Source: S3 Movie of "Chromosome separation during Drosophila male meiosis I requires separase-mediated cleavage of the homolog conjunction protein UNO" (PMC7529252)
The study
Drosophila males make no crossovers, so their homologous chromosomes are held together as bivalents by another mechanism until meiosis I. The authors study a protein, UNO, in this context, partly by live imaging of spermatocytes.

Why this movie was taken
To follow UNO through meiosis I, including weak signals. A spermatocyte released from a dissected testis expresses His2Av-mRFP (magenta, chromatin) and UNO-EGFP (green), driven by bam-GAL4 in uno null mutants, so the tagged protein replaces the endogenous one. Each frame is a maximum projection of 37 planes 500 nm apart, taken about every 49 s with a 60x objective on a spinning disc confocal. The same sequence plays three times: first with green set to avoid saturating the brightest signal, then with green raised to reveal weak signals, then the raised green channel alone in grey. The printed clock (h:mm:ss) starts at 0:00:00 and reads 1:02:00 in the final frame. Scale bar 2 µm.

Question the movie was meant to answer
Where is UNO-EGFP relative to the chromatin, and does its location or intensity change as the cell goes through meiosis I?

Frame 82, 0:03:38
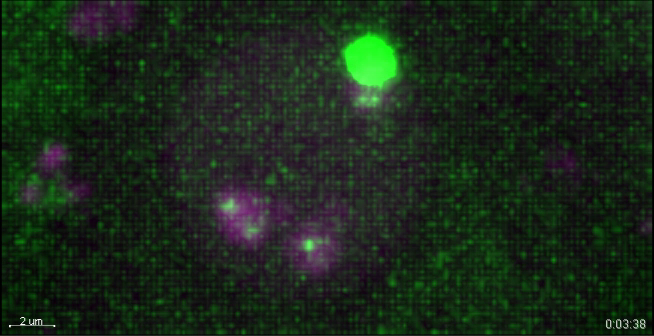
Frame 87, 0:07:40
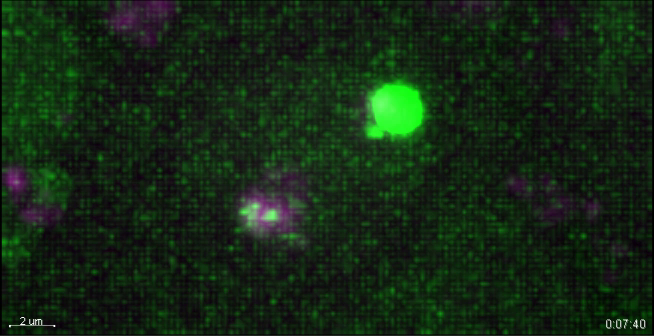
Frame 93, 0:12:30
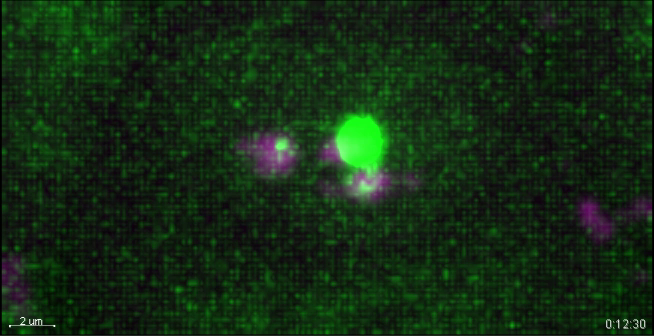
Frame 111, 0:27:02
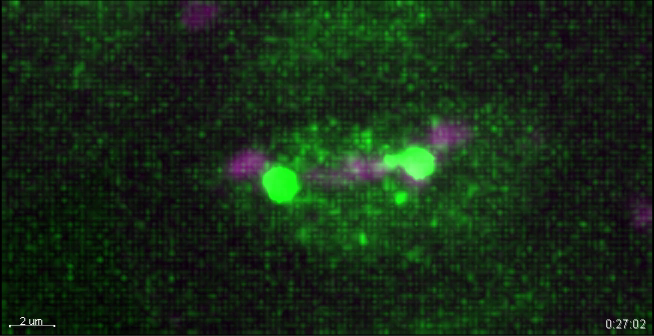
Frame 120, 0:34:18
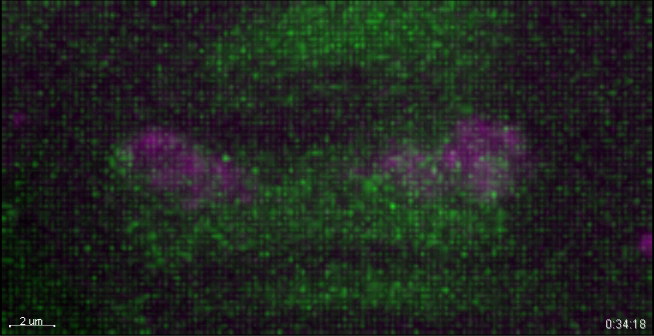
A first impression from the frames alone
Some UNO leaves chromosomes as discrete off-chromatin particles as well as haze. Seen: as the X-Y focus splits (about 26:13-27:50), UNO appears as haze plus several bright spots, some clearly off His2Av chromatin near the edge of the spindle region. By 29:39 mainly smooth haze remains in that region. No such particles were seen off chromatin before anaphase. Inference: the UNO assembly may break into multimeric pieces that then dissolve, instead of shedding only single molecules. Release could then be a collapse of a cluster, with separase cutting (known from other work) as the trigger. Alternatives are UNO on tiny DNA or rDNA fragments, UNO on spindle membranes, or noise enlarged by the maximum projection.

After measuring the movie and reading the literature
Brief UNO specks beside separating chromosomes, one cell
In one fly sperm-forming cell, as paired chromosomes separate, the UNO protein that helps hold them together appears for about two frames as bright specks away from visible chromosomes, and then mostly a smooth haze is left; where the specks come from and what becomes of them is untested.

Missing tests come first. No speck can be followed at 49 s per frame, only projections are available, no partner protein is labelled, and no second cell with cleavable UNO was seen at raised gain. My His2Av test fails its own positive control: it reads null at the particle that is probably chromosome 4. What follows is one burst in one cell.

UNO helps hold homologous chromosomes together in fly spermatocytes until separase cuts it. The first reader saw UNO-EGFP specks off the chromatin as the homologs part. They are visible in frames 110-113 and their grey copies 187-190. Strong off-chromatin peaks number six and four in frames 188 and 189, seven in the 31 frames from 156 to 186, and three in five later frames of similar haze. The brightest approach autosomal UNO dots in intensity, and they coincide with the steepest fall of the X-Y focus and the rise of haze.

Several measurements count against a strong reading. Region and threshold were set after the specks were seen. Frame 190 has none by the detector, frame 177 has one equally strong peak, and single peaks up to 92 occur outside the region. Two specks precede the split of the focus. One has a faint His2Av companion moving poleward and is probably chromosome 4, as S7 Fig C would suggest.

My preferred reading is that a little UNO leaves as brief multi-copy specks. Its support is later work: UNO and MNM multimerise, and a mutant UNO makes chromatin-free dots that vanish in anaphase. The measured specks make up only about 2-6% of the lost focus signal, assuming linear display, so collapse of the cluster into pieces is not supported as the main route. Small displaced chromatin is the chief rival. Source, dissolution and dependence on separase are untested.

It is not clearly repeated in S2 or S4 (0 of 2), though neither is at raised gain. Non-cleavable UNO in S7 shows no burst, in one cell; separase-depleted S6 shows none at low gain.

Fig 5A prints this cell at 0:27:47 with haze and specks visible but unmarked, and the passages read do not mention them. The nearest paper, PMC9767379, differs in using mutant UNO whose dots exist before anaphase. Fast single-plane imaging with a DNA dye and labelled SNM or MNM would decide.

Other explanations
1. UNO on small or displaced chromatin: chromosome 4, stretched threads, rDNA fragments (about 30%). FOR: the leading particle of 186-187 has a faint His2Av partner about 0.5 µm away in 187; the His2Av test missed it; chromosomes move fast between channels. AGAINST: no faint His2Av spot is seen beside the lateral specks at the same contrast; six places are more than chromosome 4 can supply.
2. Few moving bodies imaged at several positions while the stack is collected (about 10%). FOR: projection of 37 planes every 49 s. AGAINST: peaks lie on both sides of the chromatin; plane timing unknown.
3. Noise enlarged by maximum projection (about 10% for the bright ones; likely for many weaker ones). FOR: every frame has 6-9 SD background peaks; isolated peaks of 75-92 occur elsewhere. AGAINST: haze-matched frames have 3 in five against 10 in two.
4. UNO on spindle membranes (about 5%). FOR: some specks lie at the spindle-region edge. AGAINST: no membrane marker; the bounded haze remains after the specks go.

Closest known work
PMC9767379 (opened by keyword), nearest: UNO^chm-EGFP dots without linked His2Av in 17% of spermatocytes, fast-moving, disappearing in anaphase I; SUM is a multimerised assembly. Same: chromatin-free UNO dots that vanish in anaphase. Differs: mutant UNO, dots already present before anaphase. LEFT AS NEW: a burst of several specks appearing at anaphase with UNO of unmutated sequence, in one cell, already printed without comment in Fig 5A.
PMC6538143 (opened): off-chromatin MNM-EGFP and SNM-EGFP dots when expression is altered, in SNM presumed overexpression aggregates; present before anaphase.
PMC4847790 (opened): MNM-EGFP spot lost in 2-3 min, separase-dependent; leaves open undetectable re-distribution through the cell.
PMC9612826, PMC9359577: search results only, not opened.

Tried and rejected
Global 6 SD detection gave many background spots in every frame; replaced by fixed-region counts. First overlay used a wrong frame offset; corrected and redone. His2Av annulus test: failed on the probable chromosome 4, so no longer used to exclude chromatin. S2 and S10 spot tests not discriminating. Display gain uncertain (slope 10, median ratio 31), so the 2-6% is rough. S5 could not be opened. Literature search for released particles gave no match.

